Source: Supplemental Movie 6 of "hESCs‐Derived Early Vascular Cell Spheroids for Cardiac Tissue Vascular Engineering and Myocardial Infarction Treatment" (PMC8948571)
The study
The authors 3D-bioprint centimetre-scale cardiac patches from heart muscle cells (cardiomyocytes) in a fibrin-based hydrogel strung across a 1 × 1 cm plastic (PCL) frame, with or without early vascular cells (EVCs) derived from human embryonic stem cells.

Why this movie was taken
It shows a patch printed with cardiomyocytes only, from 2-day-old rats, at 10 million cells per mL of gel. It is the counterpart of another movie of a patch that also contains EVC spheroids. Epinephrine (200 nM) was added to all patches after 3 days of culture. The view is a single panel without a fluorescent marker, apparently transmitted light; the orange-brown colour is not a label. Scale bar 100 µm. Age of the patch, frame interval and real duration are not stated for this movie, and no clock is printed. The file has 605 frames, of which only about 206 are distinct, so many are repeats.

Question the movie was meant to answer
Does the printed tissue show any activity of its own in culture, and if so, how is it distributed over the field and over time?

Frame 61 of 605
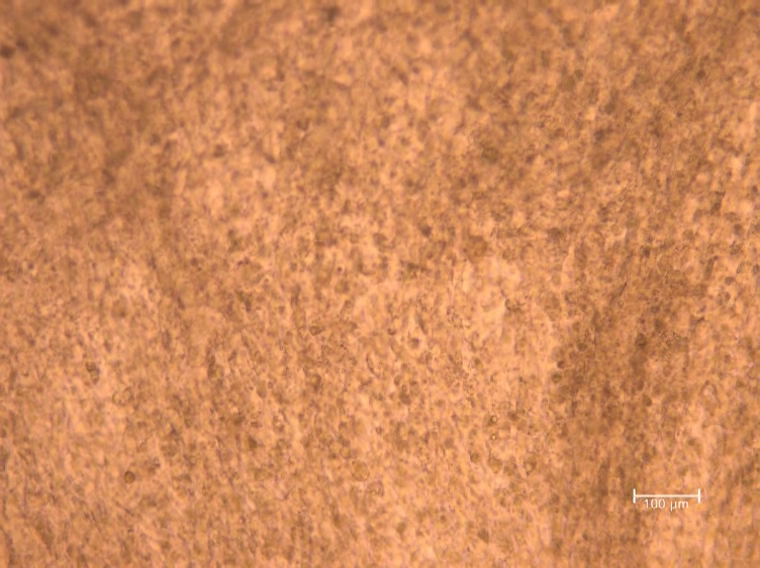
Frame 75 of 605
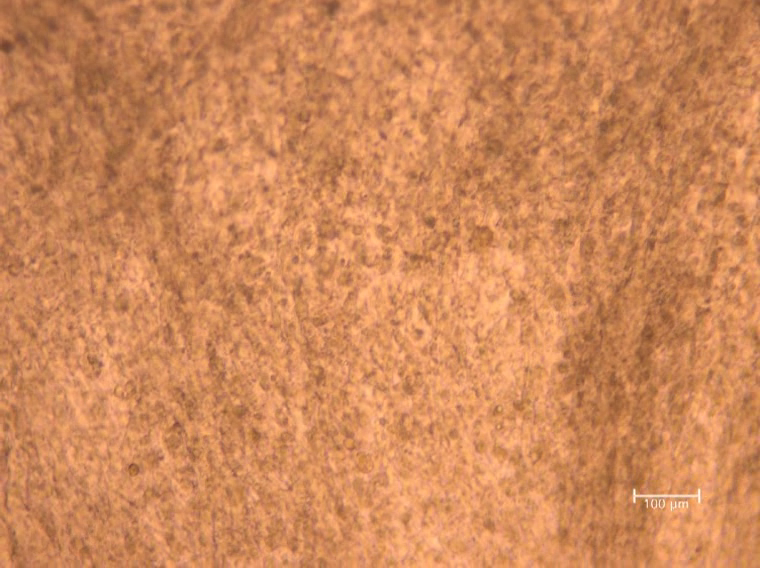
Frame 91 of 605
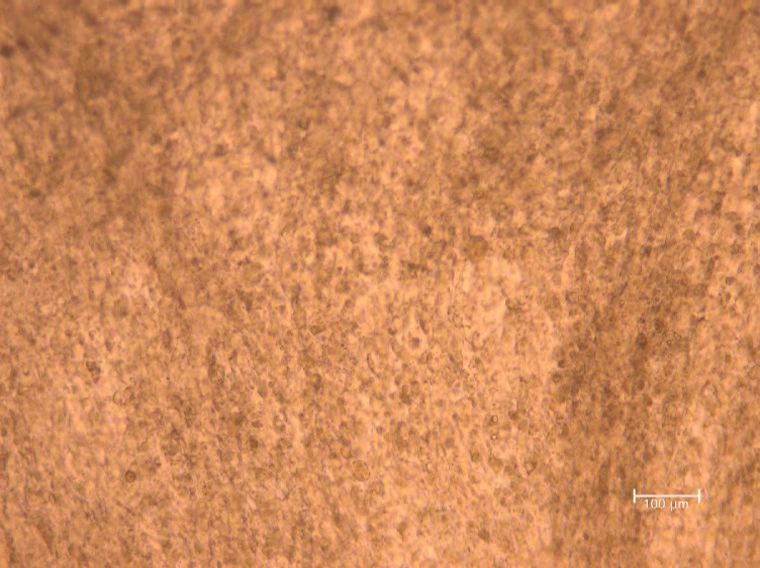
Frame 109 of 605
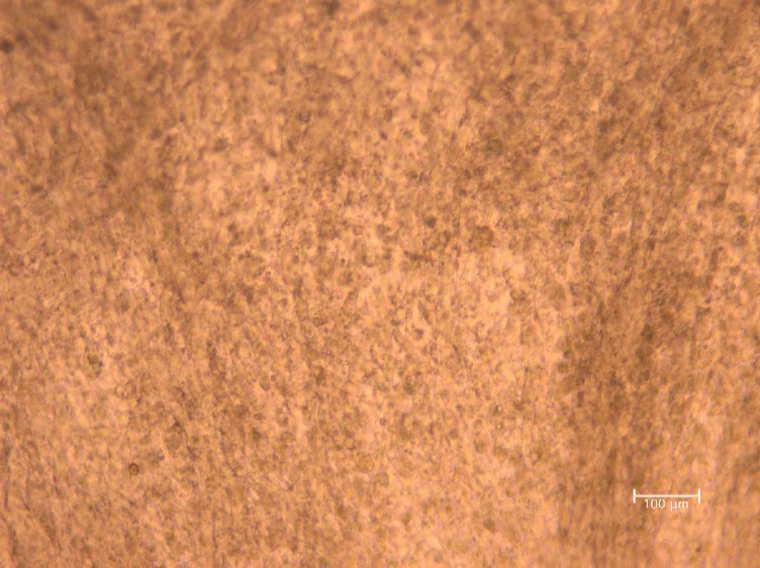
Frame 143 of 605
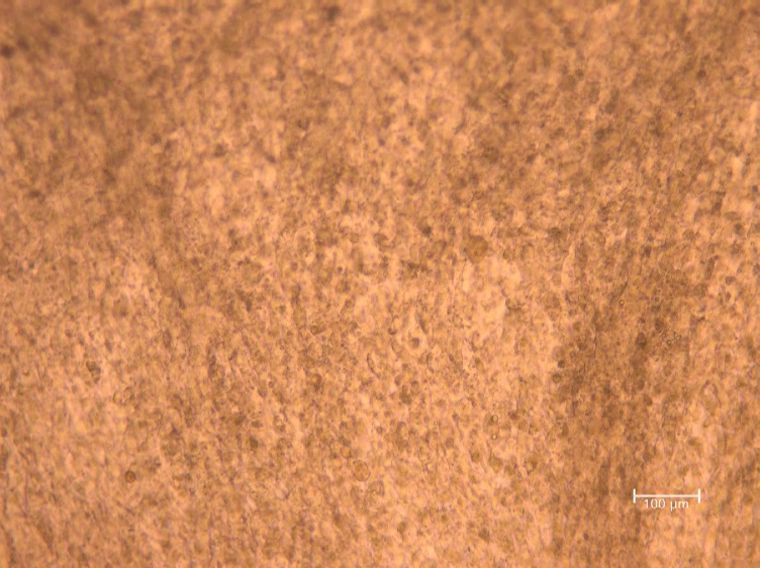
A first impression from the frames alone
The delay from preliminary pull to main stroke is longer in the second beat of most pairs. Seen (approximate onsets in the notes): first beats take about 15-17 frames from pull onset to stroke peak (about 60 to 77, 142 to 157, 341 to 357; at most about 21 for 256). Second beats take about 22-25 (87 to 111, 169 to 191, 267 to 292, 367 to 391, 550 to 574). Established: early beats often conduct more slowly through incompletely recovered heart muscle. Inference: if the two phases are two cell groups excited in sequence, the spacing between them may be a mechanical readout of slowed conduction. Exceptions: the second beat at 39 is faster (about 16-21) and the first and only beat of its group at 469 is slow (about 26). Recoil also passes straight into the pull in close pairs, so the early onset may be partly leftover recoil or overshoot. Repeated frames limit timing to about 3 frames.

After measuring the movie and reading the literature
Early heart-patch beats start with a longer pull
In one printed patch of rat heart cells that often beats in close pairs, the second beat of all five measurable pairs had a longer gentle pull before the main stroke, and most of that extra time passed before the tissue in view began to contract.

The cause of this finding could not be tested: it needs voltage mapping and paced early beats. The one dose test available came out against a simple rule, because delay does not rise as rest shortens among six second beats (rho +0.6).

What is seen is sound. The patch often beats in close pairs, and in 5 of 5 measurable pairs the second beat takes longer from preliminary pull to main stroke, by 2.5-6.7 frames (means 11.3 versus 15.9 over five first and six second beats). Other onset thresholds agree. Second beats also span more distinct images (10-13 versus 8-9), and six of six beats with no prompt successor relax without overshoot, so neither repeated frames nor elastic rebound accounts for it.

The preliminary pull drags the whole field about 2 px with almost no local deformation, so its muscle is apparently out of view. The left side then contracts, the right follows, and the main stroke comes. Most of the added time precedes left contraction (paired +3 to +5 frames, 5 of 5). A smaller part follows: corner reversal to stroke is longer in 5 of 5 pairs by 0.2-2.6 frames, left-to-middle time by 0.4-1.0 frames in 5 of 5 at the half level, and left-to-right time by 0.1-0.4 in 4 of 5. The two in-field shifts are finer than the sampling. I first read the visible field as unchanged; further thresholds did not bear that out.

The first reader's inference, slower conduction in an early beat, is thus possible, mainly before the visible tissue and perhaps slightly within it. Slowing strongest near the origin is modelled in PMC4267181. Two beats resist: 39 has the shortest coupling but the shortest lead-in to left contraction, and 469 follows a long rest but has the longest delay. In 469, 391 and 574 the early pull points differently, suggesting another starting site; shifting origins are measured in murine cultures (PMC9541716). Residual tension could also slow the pull. Contraction order need not follow electrical order (PMC7511828).

S7 shows the same sequence but no pairs, and the calcium movies are too coarse, so 0 of 3 other movies tests it. The paper cites this movie only for spontaneous beating; its patch results, Fig. 3 and Fig. S3 show no such timing.

Verdict: a real, modest timing difference in five pairs from one patch, probably ordinary early-beat slowing or a shifting start site.

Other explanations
1. Different or additional off-screen starting site, about 30%. For: the vertical pull leads the horizontal by 8.1 frames in 469 and 3.7 and 3.5 in 391 and 574, versus 0.2-0.9 in 5 first beats; it explains 469; PMC9541716 measured shifting origins in murine cultures. Against: 39 and 191 show no lead (-0.5, 0.6), 111 and 292 little (1.5, 1.6); group difference p=0.18.
2. Residual tension of the previous stroke slowing the pull, about 15%. For: peak pull speed is 0.28-0.31 px/frame in 4 of 6 second beats versus 0.35-0.38 in 5 first beats. Against: 39 and 391 pull fastest (0.43, 0.44); group p=0.43; 469, after a long rest, is slowest (0.25). Recoil overshoot is unlikely: 6 of 6 beats with no prompt successor return without overshoot.
3. Repeated-frame artefact, under 5% for the main delay (distinct images 8-9 versus 10-13), but a real risk for the in-field shifts: beat 357's left-to-right value is inflated by repeated images.
4. Slowing only between the two visible regions, under 5%: it leaves the paired +3 to +5 frames before left contraction unexplained. Some in-field slowing alongside is not excluded; the first reader's refutation (equal regional delays) is not met.

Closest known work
Nearest: PMC4267181 (opened). Calls it well known that premature impulses conduct more slowly at shorter coupling, and models slowing strongest near the start site. Same: early beats, delay near the origin. Differs: electrical model of infarcted tissue, no mechanics.
PMC9541716 (opened): murine ventricular cultures with irregular intervals, activity from the edge and frequent shifts of origin. Differs: electrode arrays on monolayers; no pull-to-stroke delay; larger origin changes go with longer intervals, fitting 469 better than the pairs.
PMC7511828 (opened): in human iPSC cardiomyocyte sheets contraction order need not follow excitation order, a caution against reading motion delay as conduction.
PMC6895104 (opened): image-correlation maps of contraction origin and propagation; no early-versus-late comparison in the passages read.
PMC5644204 (opened): no matching passage. PMC5689613: not opened.
Left as new: only the label-free mechanical timing of paired beats in this one patch.

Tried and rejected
First tracking attempt failed on a library argument and was rewritten. My own earlier claim that in-field spread is equal in first and second beats was withdrawn: equal means (2.70 versus 2.74) hid beat 357, inflated by repeated images; with more thresholds, left-to-middle is longer in 5 of 5 pairs at the 30% and half levels (4 of 5 at 70%, where repeated images reverse 357; 5 of 5 with them removed) and left-to-right in 4 of 5. Rejected: repeated frames for the main delay; recoil overshoot; a simple rest-interval rule (fails on 39 and 469). Weak contraction is not the cause: left strain is slightly larger in second beats (-2.44 versus -2.22%, p=0.004). Real seconds not assigned: S6's acquisition rate is unknown. Many timing comparisons were made without correction, and beats within a patch are correlated.

